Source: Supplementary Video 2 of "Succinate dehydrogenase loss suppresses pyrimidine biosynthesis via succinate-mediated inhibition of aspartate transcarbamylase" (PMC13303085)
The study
The authors use a genetically encoded aspartate biosensor and live-cell imaging to follow relative aspartate levels and proliferation together in cultured human cancer cells, with or without treatments that limit aspartate.

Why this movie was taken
It is one of the control recordings without aspartate limitation. The file has only a number as its caption; the in-text citation points to clonal 143B osteosarcoma cells in DMEM with 1 mM pyruvate, treated with DMSO vehicle. Green is jAspSnFR3, a cytosolic sensor whose GFP brightens when it binds aspartate; red is a nuclear-localised mRuby2 (NucRFP), used to count nuclei and to normalise the green signal (GFP:RFP per well). Expression brightness may differ between cells. Single panel, green and red overlaid, Incucyte live-cell imager, field 0.88 x 0.65 mm, scale bar 200 µm. 26 frames, roughly 3 h apart; the printed clock runs from 0d 0h 0m to 2d 23h 10m.

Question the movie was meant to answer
How do cell number and the green sensor signal relative to red behave over about three days in vehicle-treated cells in this medium?

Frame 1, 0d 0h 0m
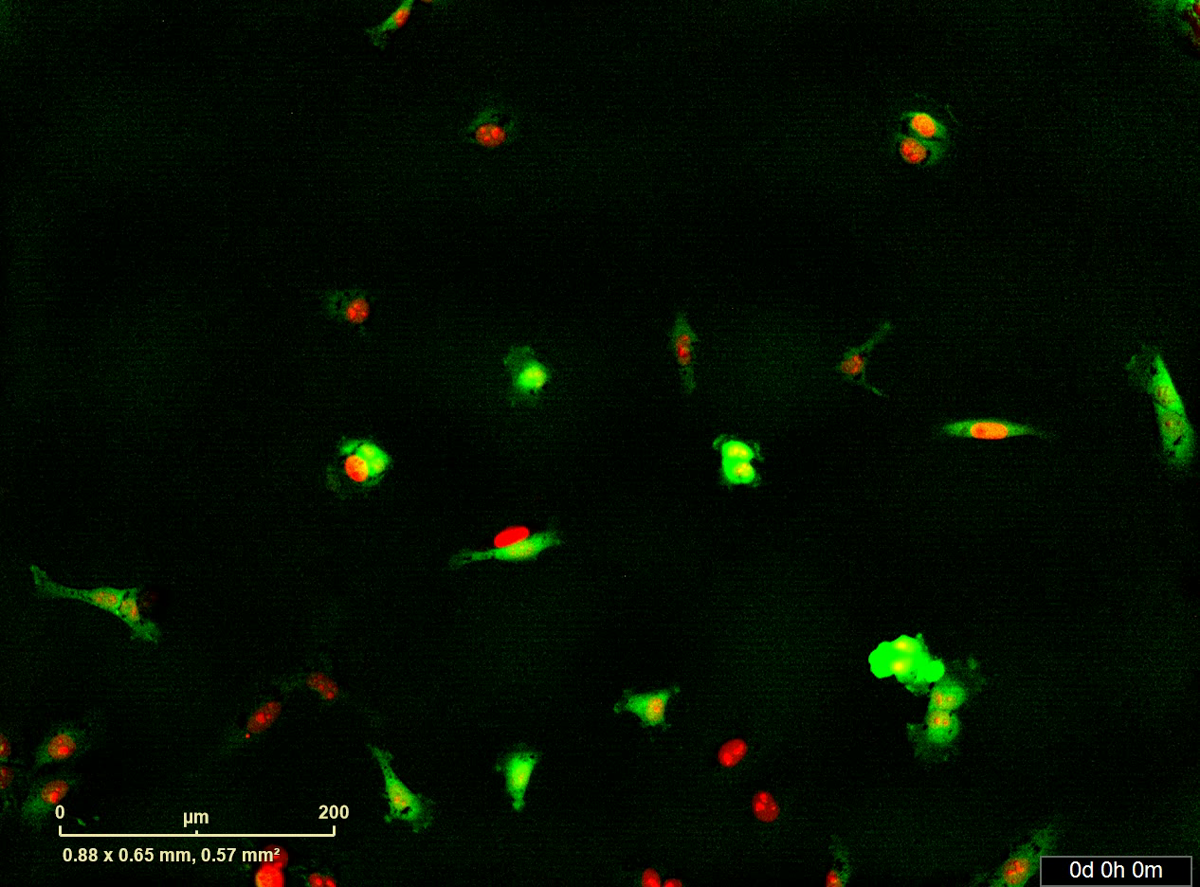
These are 143B osteosarcoma cells, whose growth depends on a steady supply of aspartate for protein, purine and pyrimidine synthesis. Proliferating cells generally make most of their own aspartate: mitochondria supply oxaloacetate and the oxidised cofactors, transaminases convert it, and carriers export the product to the cytosol. Most cells import aspartate poorly. Pyruvate in the medium helps regenerate NAD+ through lactate dehydrogenase, so with DMSO alone this supply should be unconstrained. The recording asks how proliferation, counted by NucRFP, and cytosolic aspartate, reported by jAspSnFR3 relative to NucRFP, run together in that condition.

At the start the culture is sparse, with roughly 40 nuclei and much open substrate. Many cells are already attached, as spindles or with protrusions, while others are compact and rounded. Several nuclei sit in close pairs, probably sisters from recent divisions, though chance neighbours are possible. Sensor brightness varies widely: a few nuclei have almost no detectable jAspSnFR3 around them, while one rounded clump saturates the signal. Such differences probably reflect sensor expression and cell thickness at least as much as aspartate, which is why the ratio is taken across the well. This frame sets the baseline and cannot yet show a growth rate or an aspartate trend.

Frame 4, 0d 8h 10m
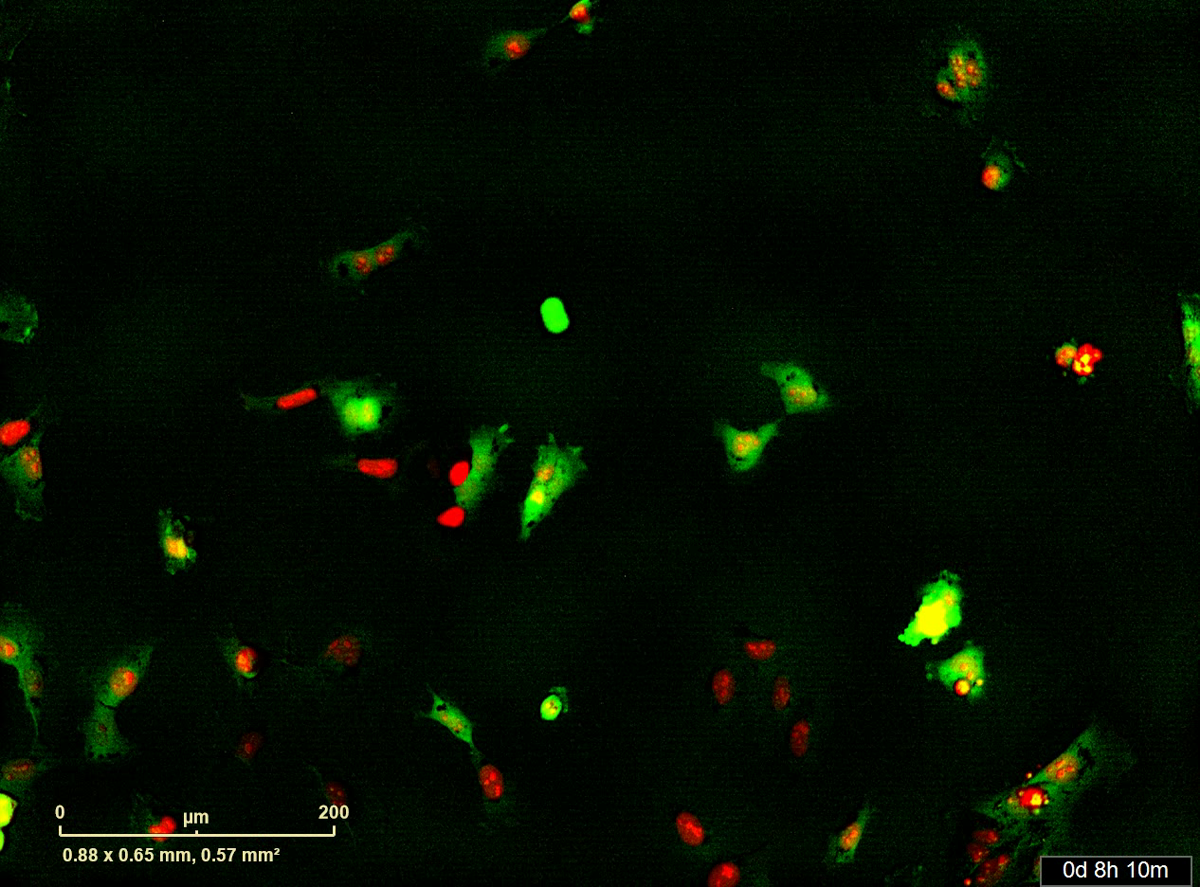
The culture is actively cycling without imposed aspartate limitation, consistent with a supply adequate for building new cells, though eight hours is too short to give a growth rate. The two sensor-poor nuclei low in the field have become four, and each of the two strongly NucRFP-positive nuclei beside brighter cells has become two. The compact central pair has separated and flattened into two motile cells with protrusions, so it was probably a late-mitotic pair respreading after division.

Those daughters also lose much of their jAspSnFR3 brightness as they flatten, probably because each pixel now samples thinner cytoplasm rather than because aspartate fell. Likewise, a newly rounded, very bright cell above them is probably in mitosis.

Some cells are being lost too: a spindle cell on the right has disappeared, with a cluster of NucRFP fragments appearing nearby, probably from apoptosis. Net growth is therefore divisions minus background death, and no culture-wide aspartate trend is evident yet.

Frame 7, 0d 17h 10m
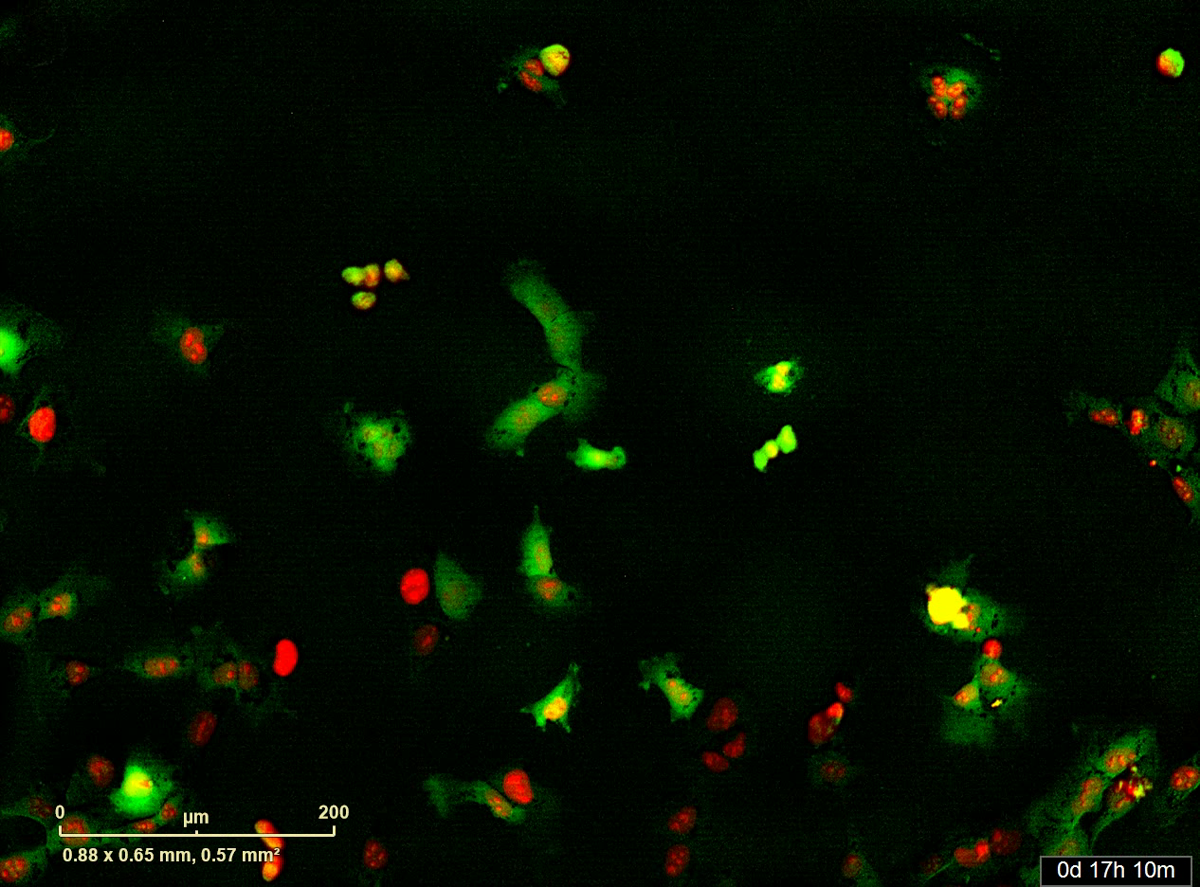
Division is outpacing loss: roughly 80 nuclei now occupy the field, against about 40 at the start, although migration across its edges contributes. The central sisters that respread before 8 h are compact again, one with two bright nuclear lobes, so both have probably returned to mitosis together. That would fit a cycle of under a day and an aspartate supply that meets biosynthetic demand. A neighbouring two-nucleus unit has likewise become four compact bodies, more likely near-synchronous divisions than apoptotic fragmentation. The four strongly NucRFP-positive cells keep migrating without dividing again.

Another unit with two nuclei rounded into a single bright sphere and then flattened with a cluster of several, perhaps four, nuclei. Chromosomes were therefore probably shared out, but no cell borders show, so this could be two neighbours dividing together or one binucleate cell dividing. Its jAspSnFR3 rose on rounding and fell on respreading, which supports the cell-thickness explanation for such swings. Sensor-positive cells are on average somewhat dimmer than at the start, when many were still compact; spreading probably explains much of this, and a modest aspartate change cannot be excluded.

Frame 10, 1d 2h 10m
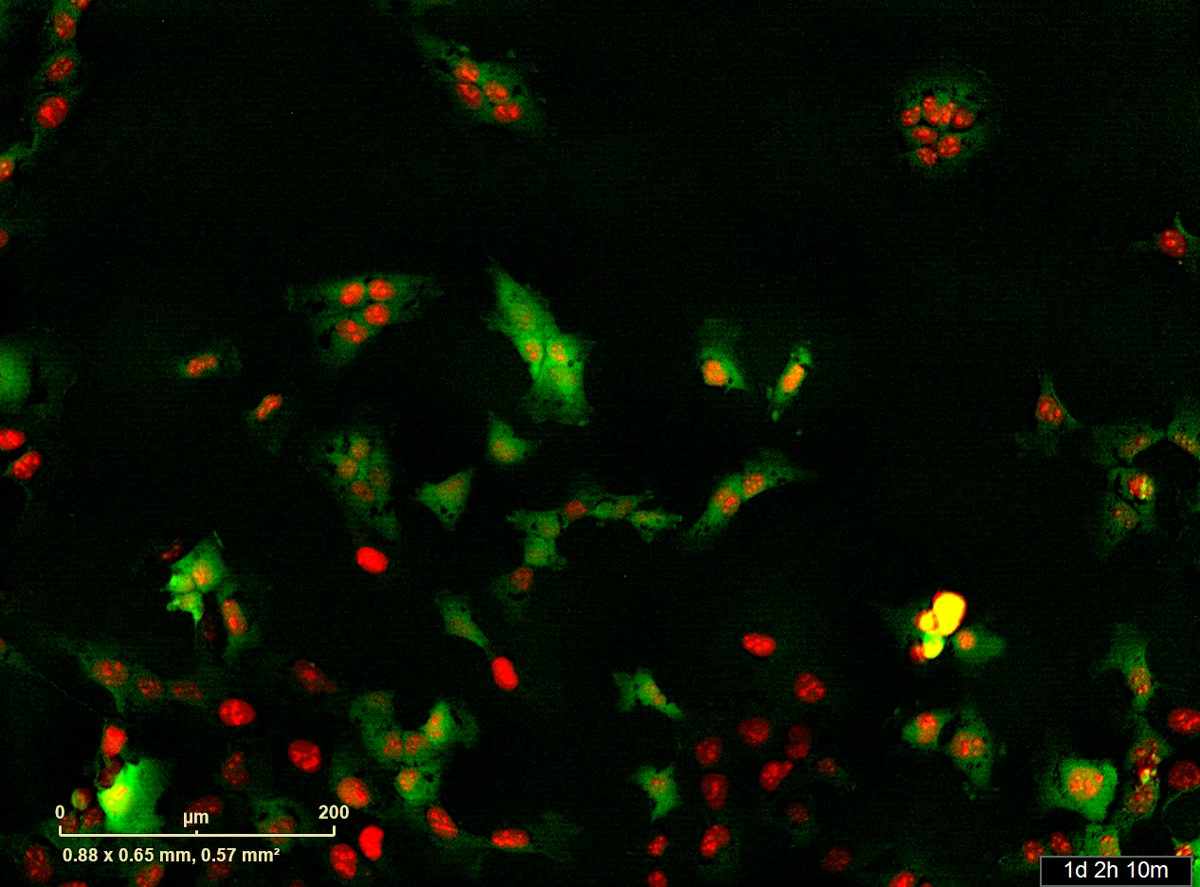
Division is carrying the culture into another generation: roughly 105 nuclei are now in the field, up from about 80 nine hours ago, with no visible sign of a biosynthetic shortage. The compact central sisters have produced spread, motile daughters, and the neighbouring four compact bodies have become four flat cells with intact nuclei, confirming mitosis rather than apoptosis. The strongly NucRFP-positive cells, quiet at the last note, divided within about three hours of it. They had last divided between about 3 and 8 h, so their cycle is probably about 12 h, give or take a few hours.

The unit that rounded and respread with several nuclei now clearly carries four, separate and intact, so a tight group of cells that divided together is likely, though its borders remain unclear.

jAspSnFR3 again dims as mitotic cells respread. Summed over the field, displayed jAspSnFR3 relative to NucRFP is about a third lower than at the start. The loss is on the sensor side, because NucRFP per nucleus is steady, but flattening and a changing mix of sensor-rich and sensor-poor cells could produce it without a fall in aspartate. The saturated clump stays rounded far longer than mitosis lasts, so piled-up or dying cells are likelier there.

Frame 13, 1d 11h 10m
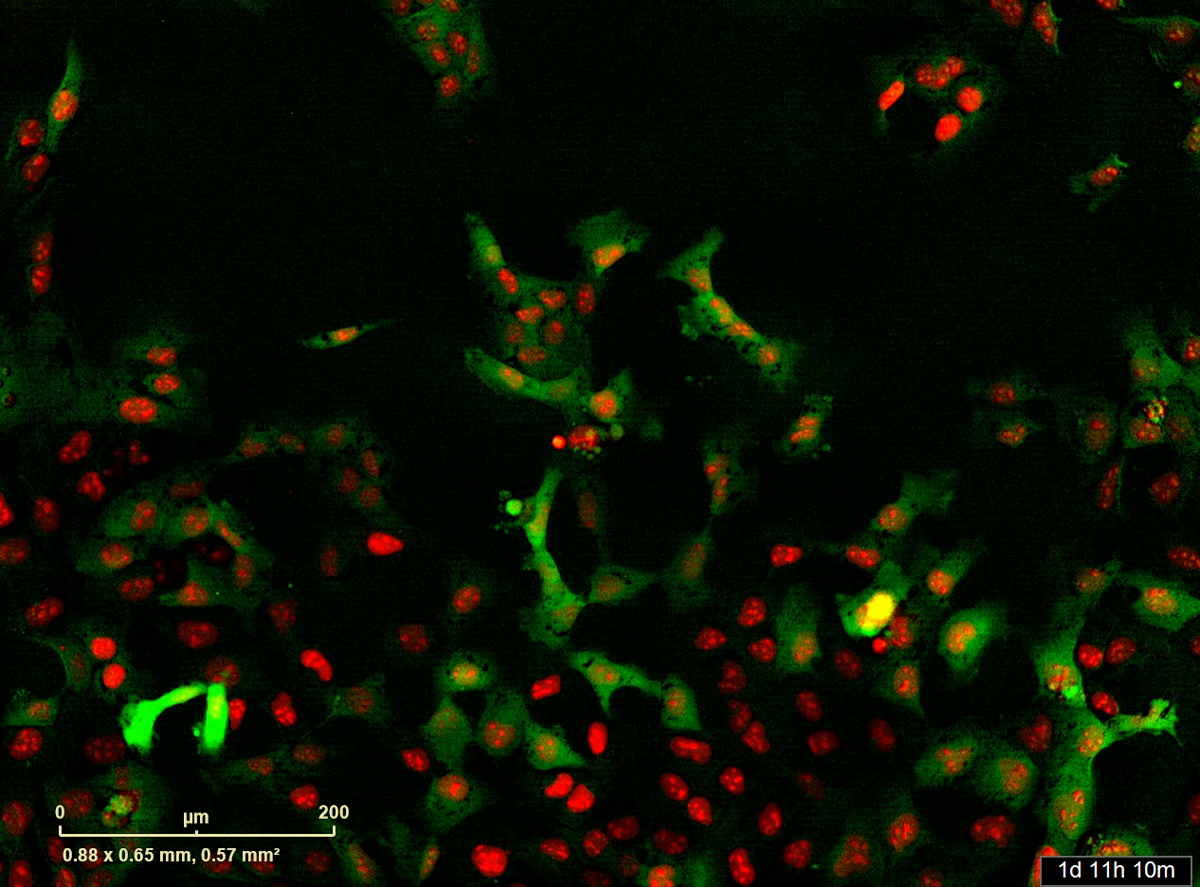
Proliferation continues without slowing: roughly 180 nuclei occupy the field, up from about 105, although some may have migrated in. Near the left, a four-nucleus group loosens, some members round up, and it respreads as a chain of about six cells, so several probably divided. At least two strongly NucRFP-positive cells have also produced paired daughters that then move apart, about 12 h after such cells last divided. The lower culture is filling in, with no visible contact arrest.

Loss remains limited: one central cell has apparently broken into NucRFP-positive bodies and blebs, probably through apoptosis. The saturated clump loosened after 1d 5h, leaving flat cells around one bright body, so it probably held living cells as well as something rounded or dying.

The brightest cell, lower left, stayed intense while flat and probably divided into two narrow, equally bright bodies, so high sensor expression contributes as well as thickness. Sensor-positive cells are now nearly as bright as nine hours ago, yet the field's displayed jAspSnFR3-to-NucRFP ratio keeps falling, to a little over half its starting value. Sensor-poor cells are multiplying too, so changing lineage proportions are a likely contributor and need no fall in aspartate.

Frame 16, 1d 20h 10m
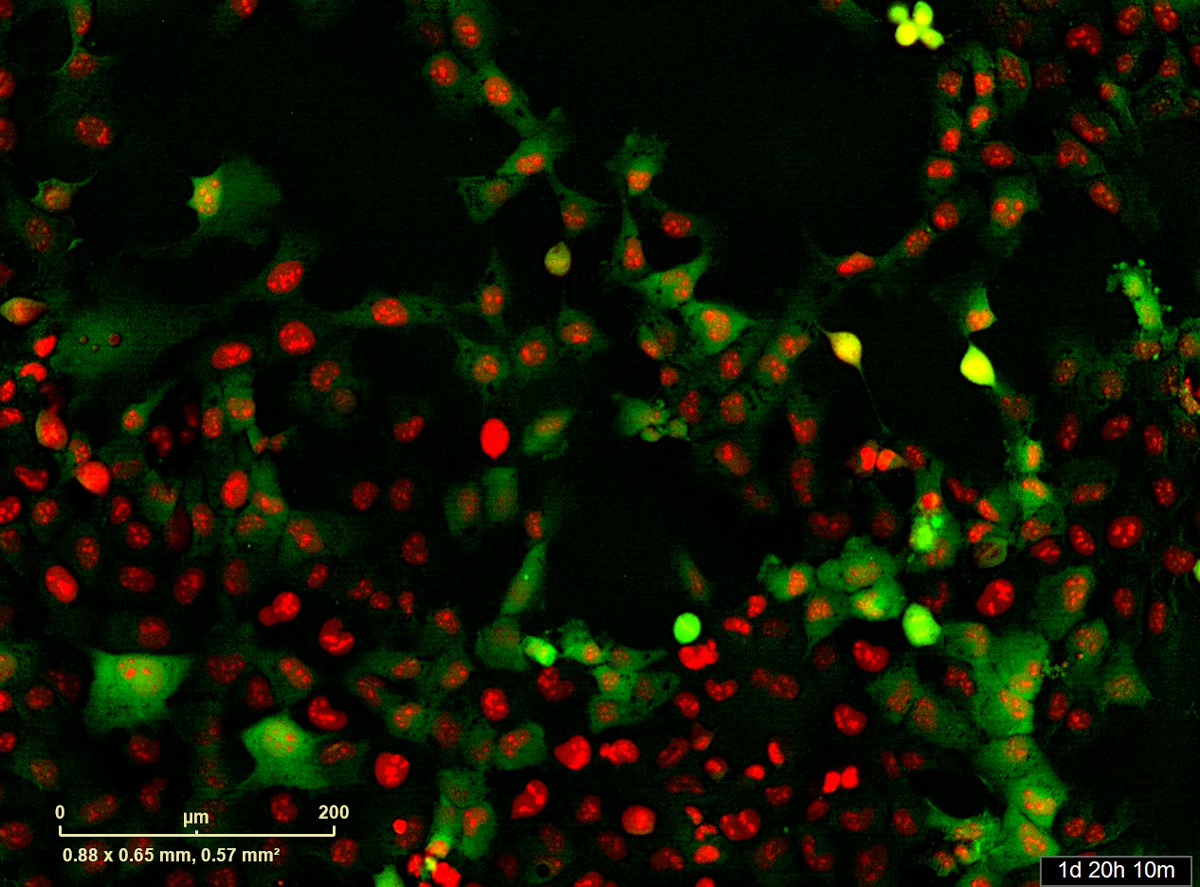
The cells keep dividing and are now colonising the open upper substrate: roughly 280 nuclei occupy the field, up from about 180, with migration contributing. The upper-right group has become a crowded patch, and motile cells bridge the top cluster to the centre. Teardrop cells with thin tails have probably rounded for mitosis while retaining attachment threads. NucRFP and jAspSnFR3 overlap throughout several compact cells, as expected when nuclear envelope breakdown mixes their contents. Other divisions have finished; near the former saturated clump, several bright cells spread beside a blebbed remnant.

The two intense cells at lower left flattened by 1d 14h and dimmed sharply, though they remain brighter than most neighbours. Their area grew by about half as their brightness nearly halved, so the sensor summed over both changed little, which is what spreading a fixed amount of sensor would give. Other sensor-positive cells hold steady as density rises, while the field's displayed ratio to NucRFP is down to about half its starting value, probably in part because sensor-poor cells make up more of the culture. Blebbed cells and fragments indicate continuing loss, but growth still outweighs it.

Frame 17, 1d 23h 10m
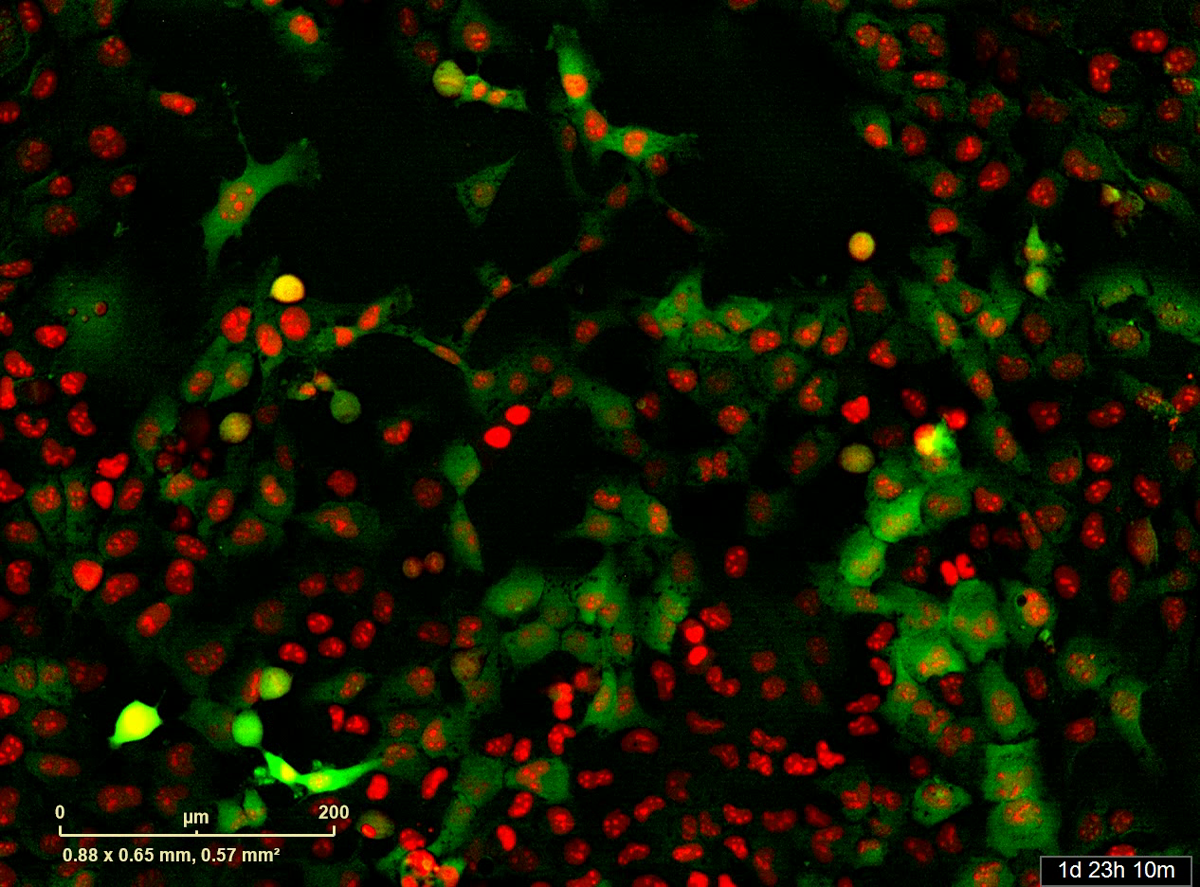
Mitosis is still renewing the culture: roughly 350 nuclei now occupy the field, up from about 280, with migration again contributing. The rounded, strongly NucRFP-positive cell near the centre has become two close nuclei, almost certainly daughters. The thin-tailed cells and the two intense rounded cells at lower centre and right are no longer rounded, and flatter, dimmer cells occupy those areas, fitting division and respreading. A new set of spherical cells with mixed NucRFP and jAspSnFR3 is probably entering mitosis, so divisions remain unsynchronised.

The intense lower-left pair, flat three hours ago, brightens sharply again: one rounds up, while the other probably becomes two narrow cells. That reversal better fits rounding and thickness than a lasting aspartate change. Spread sensor-positive cells hold similar jAspSnFR3 levels despite crowding, so supply probably still meets demand. The central blebbed cell has gone, consistent with continuing low-level death.

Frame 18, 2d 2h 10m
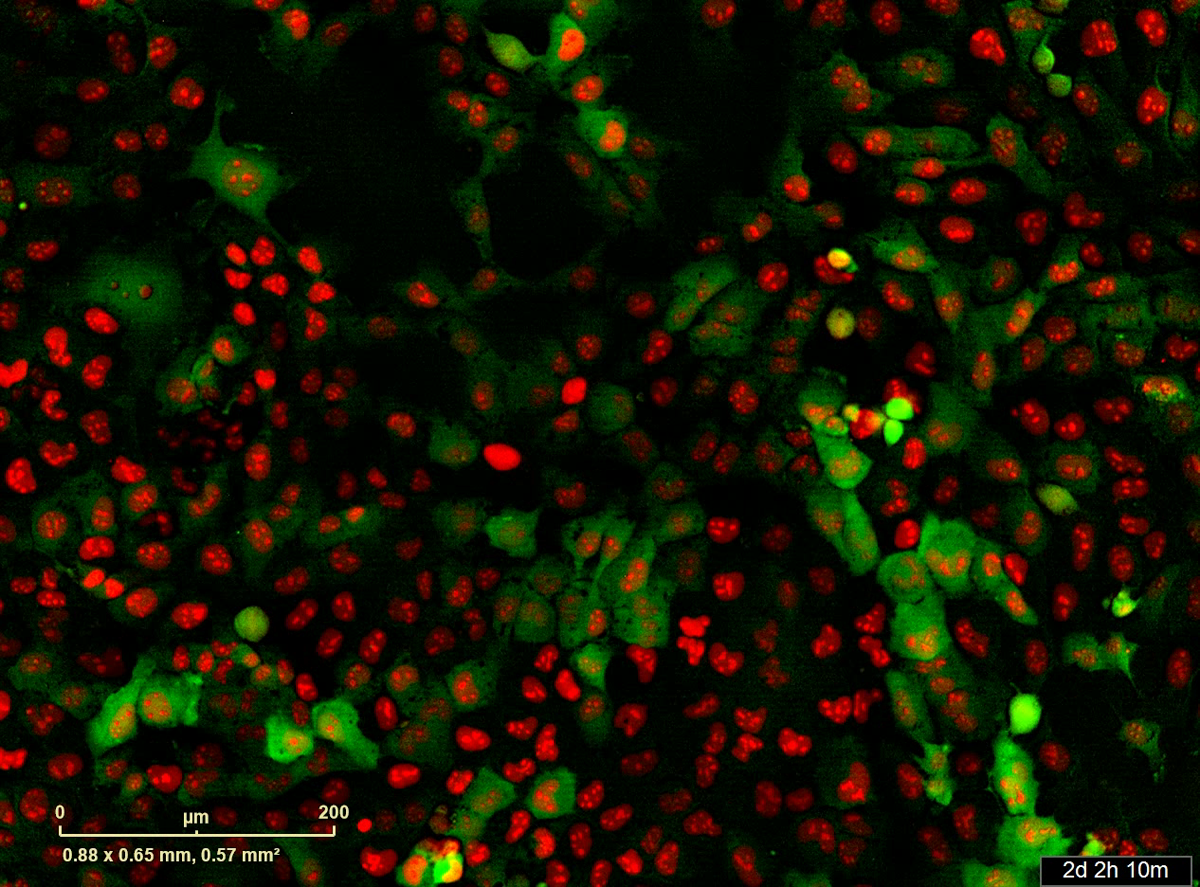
The culture keeps dividing and closing its open spaces, with roughly 400 nuclei now in the field against about 350, migration again included. The intense lower-left pair has resolved into four spread cells: the rounded one probably divided, and the two narrow cells flattened out. Their jAspSnFR3 falls steeply as they spread, completing another rise and fall with cell shape rather than a lasting change in aspartate.

The two strongly NucRFP-positive daughters near the centre have already moved well apart. Another pair of compact, smooth nuclei in the lower centre has become larger and lobed, as expected when chromatin decondenses after mitosis. New rounded, bright cells show that other cells are entering division. Two very bright bodies near a clump at right centre could be fresh daughters, but I cannot see clear nuclei in them, so dying cells are possible.

Spread sensor-positive cells still keep similar jAspSnFR3 levels despite crowding, arguing against a large aspartate shortfall, although the field as a whole carries less sensor per nucleus than before, as sensor-poor cells become more common.

